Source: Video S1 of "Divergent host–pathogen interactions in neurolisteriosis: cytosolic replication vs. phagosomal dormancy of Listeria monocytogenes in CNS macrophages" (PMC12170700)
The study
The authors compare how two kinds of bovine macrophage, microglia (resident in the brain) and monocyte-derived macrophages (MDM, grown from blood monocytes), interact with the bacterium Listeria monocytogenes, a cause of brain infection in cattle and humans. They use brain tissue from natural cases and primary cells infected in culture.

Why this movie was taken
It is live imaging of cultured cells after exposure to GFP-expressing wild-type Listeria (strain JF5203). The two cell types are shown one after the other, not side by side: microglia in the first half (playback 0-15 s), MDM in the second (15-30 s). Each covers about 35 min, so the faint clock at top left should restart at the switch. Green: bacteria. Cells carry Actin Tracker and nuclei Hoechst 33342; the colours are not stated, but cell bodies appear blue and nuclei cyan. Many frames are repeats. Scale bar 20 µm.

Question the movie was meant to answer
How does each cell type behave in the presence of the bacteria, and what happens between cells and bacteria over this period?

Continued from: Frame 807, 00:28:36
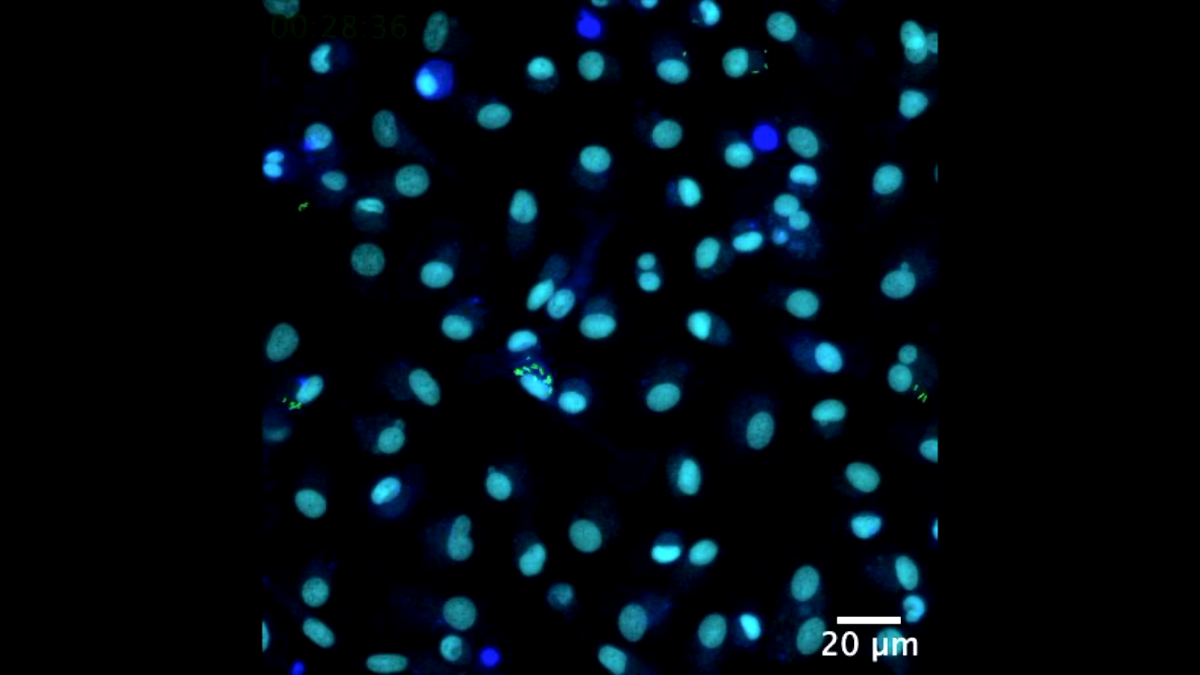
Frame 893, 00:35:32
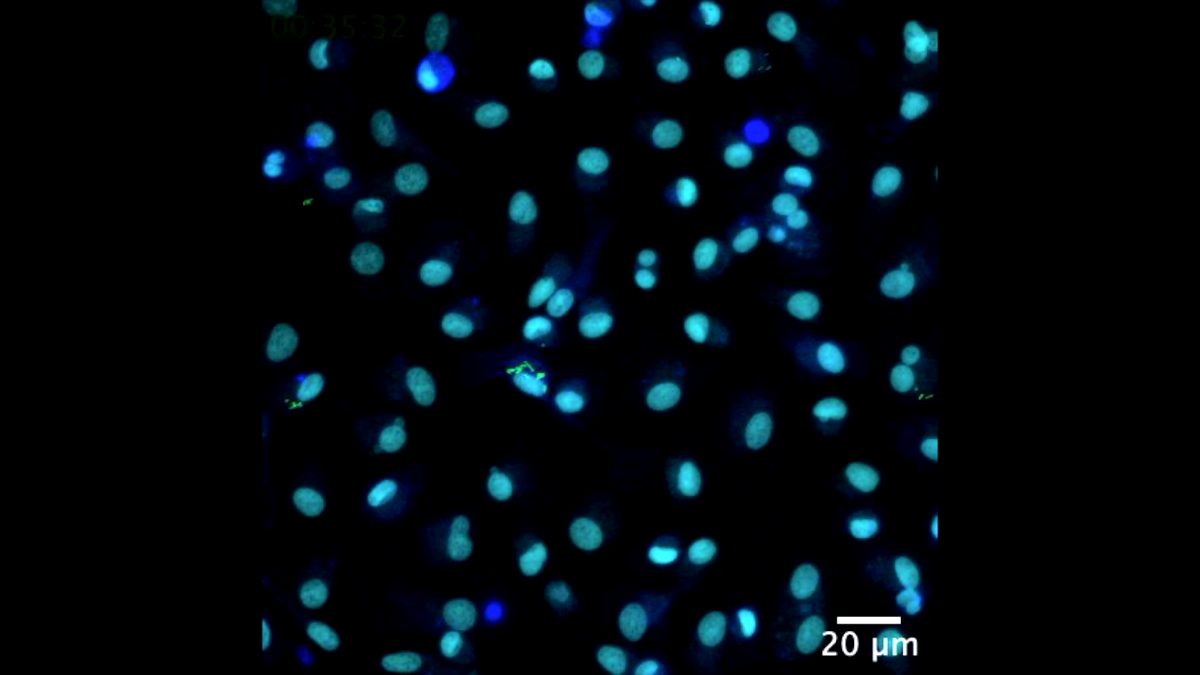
The neighbouring MDM pulls away from the central host and may take a little of its bacterial load. Its nucleus moves about 6 µm away from the arc, mostly by 32:56, and a tiny spot follows at a nearly constant distance. That co-movement fits adhesion or uptake of one or a few bacteria, supporting the earlier suspicion that both cells were in contact. The spot is nearly as strong in the Hoechst channel as in GFP, so a fragment of stained DNA is not excluded. Handover between macrophages or pickup from the host's surface could explain it; ActA-driven spread is not shown, since no tail or protrusion is visible. A thin, faint Actin Tracker sheet slowly widens beside the host where the neighbour had been.

The central host keeps its group, which gathers more closely beside its nucleus without clear loss. The second host also retains its bacteria, while the bacteria-free MDM beside it disappears from view. The rods at the small third host and the binucleate cell remain but weaken. A free chain touching no cell fades as well, so bleaching or defocus is explanation enough and degradation need not be invoked. The presumed lysed cell does not regain its Actin Tracker signal, consistent with lasting damage. The MDM have almost stopped moving, at about 0.2 µm per minute. After 35 minutes, a few hold bacteria persistently, but killing remains unproven.

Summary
Macrophages capture bacteria by actin-driven engulfment and try to kill them in phagosomes; *Listeria* is known to escape through listeriolysin O and spread using ActA. In the microglial culture, contact was sparse at 00:00. By 27:00 many GFP chains and clumps had appeared, mostly drifting between cells in one direction. A few microglia kept small GFP spots, and one elongated cell gained a pair of rods at about 14-16 minutes and held GFP there to 52:00. A tangle near the branched cell coiled by about 20 minutes, then packed by 41:00 and shifted by 52:00, so it may have been tethered outside. Several microglia retracted or rounded without lasting contact, and two nuclei clearly condensed.

The MDM culture was denser, about 70 cells, with no visible bacteria at 00:00. Many MDM crawled at first, but only about four had contact by 09:32. One drew bacteria toward its nucleus between 00:52 and 04:20, doubled its load at 13:00 and kept it to 35:32; two others also appear to have taken bacteria in. One bacteria-free MDM brightened by 19:04, then lost its Actin Tracker signal between 22:32 and 24:16. Crawling slowed throughout, from about 0.7 to 0.2 µm per minute.

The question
The movie answers it partly. Microglia stayed in place and met many bacteria, but most contacts were brief (27:00 to 52:00); small, established GFP spots were the main exception. MDM crawled actively early on, without evident convergence on bacteria, then nearly stopped, and a few held what they caught (09:32, 19:04, 35:32). Neither half shows actin tails, clear cell-to-cell spread, intracellular growth or killing. Uptake is likely in a few cells of each type but unproven, because surface-bound and internal bacteria look alike here, and a free chain in the MDM culture persisted just as long. The cultures differ in cell density and visible bacterial load, and the microglial clock runs to 52 minutes against 35 for MDM, so the movie cannot rank their phagocytic or killing ability.

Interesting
1. *Listeria* stay as chains and tangles when free, but lie as separate rods soon after landing on a host: within about two minutes on the elongated microglial cell (by 16 minutes) and about four on a small MDM (05:12 to 08:40). Dispersal after capture is plausible with moderate confidence, from only a few events. ActA is known to make *Listeria* aggregate outside cells (PMC3561219, PMC11263170). Compare an ActA mutant and identical inocula, with and without cells, and stain vacuole membranes.

2. An MDM without visible bacteria gains diffuse Actin Tracker signal, then loses most of it between 22:32 and 23:24. Bystander lysis is plausible, with moderate confidence in membrane failure and low confidence in its cause. MDM motility falls about fourfold over the same movie and several microglia condense, so general stress must be tested too. Add a membrane-impermeant dye, listeriolysin O mutants, caspase-1 or gasdermin D inhibition, and uninfected cells under the same illumination.

3. A tiny spot moves away with the neighbour of the central MDM (28:36 to 35:32). This could be bacterial handover or pickup from the host's surface, but its Hoechst signal nearly equals its GFP, so even its bacterial identity is uncertain; confidence is low. Test it by three-dimensional imaging with membrane labels, antibody staining of outside bacteria before permeabilisation, and ActA mutants.

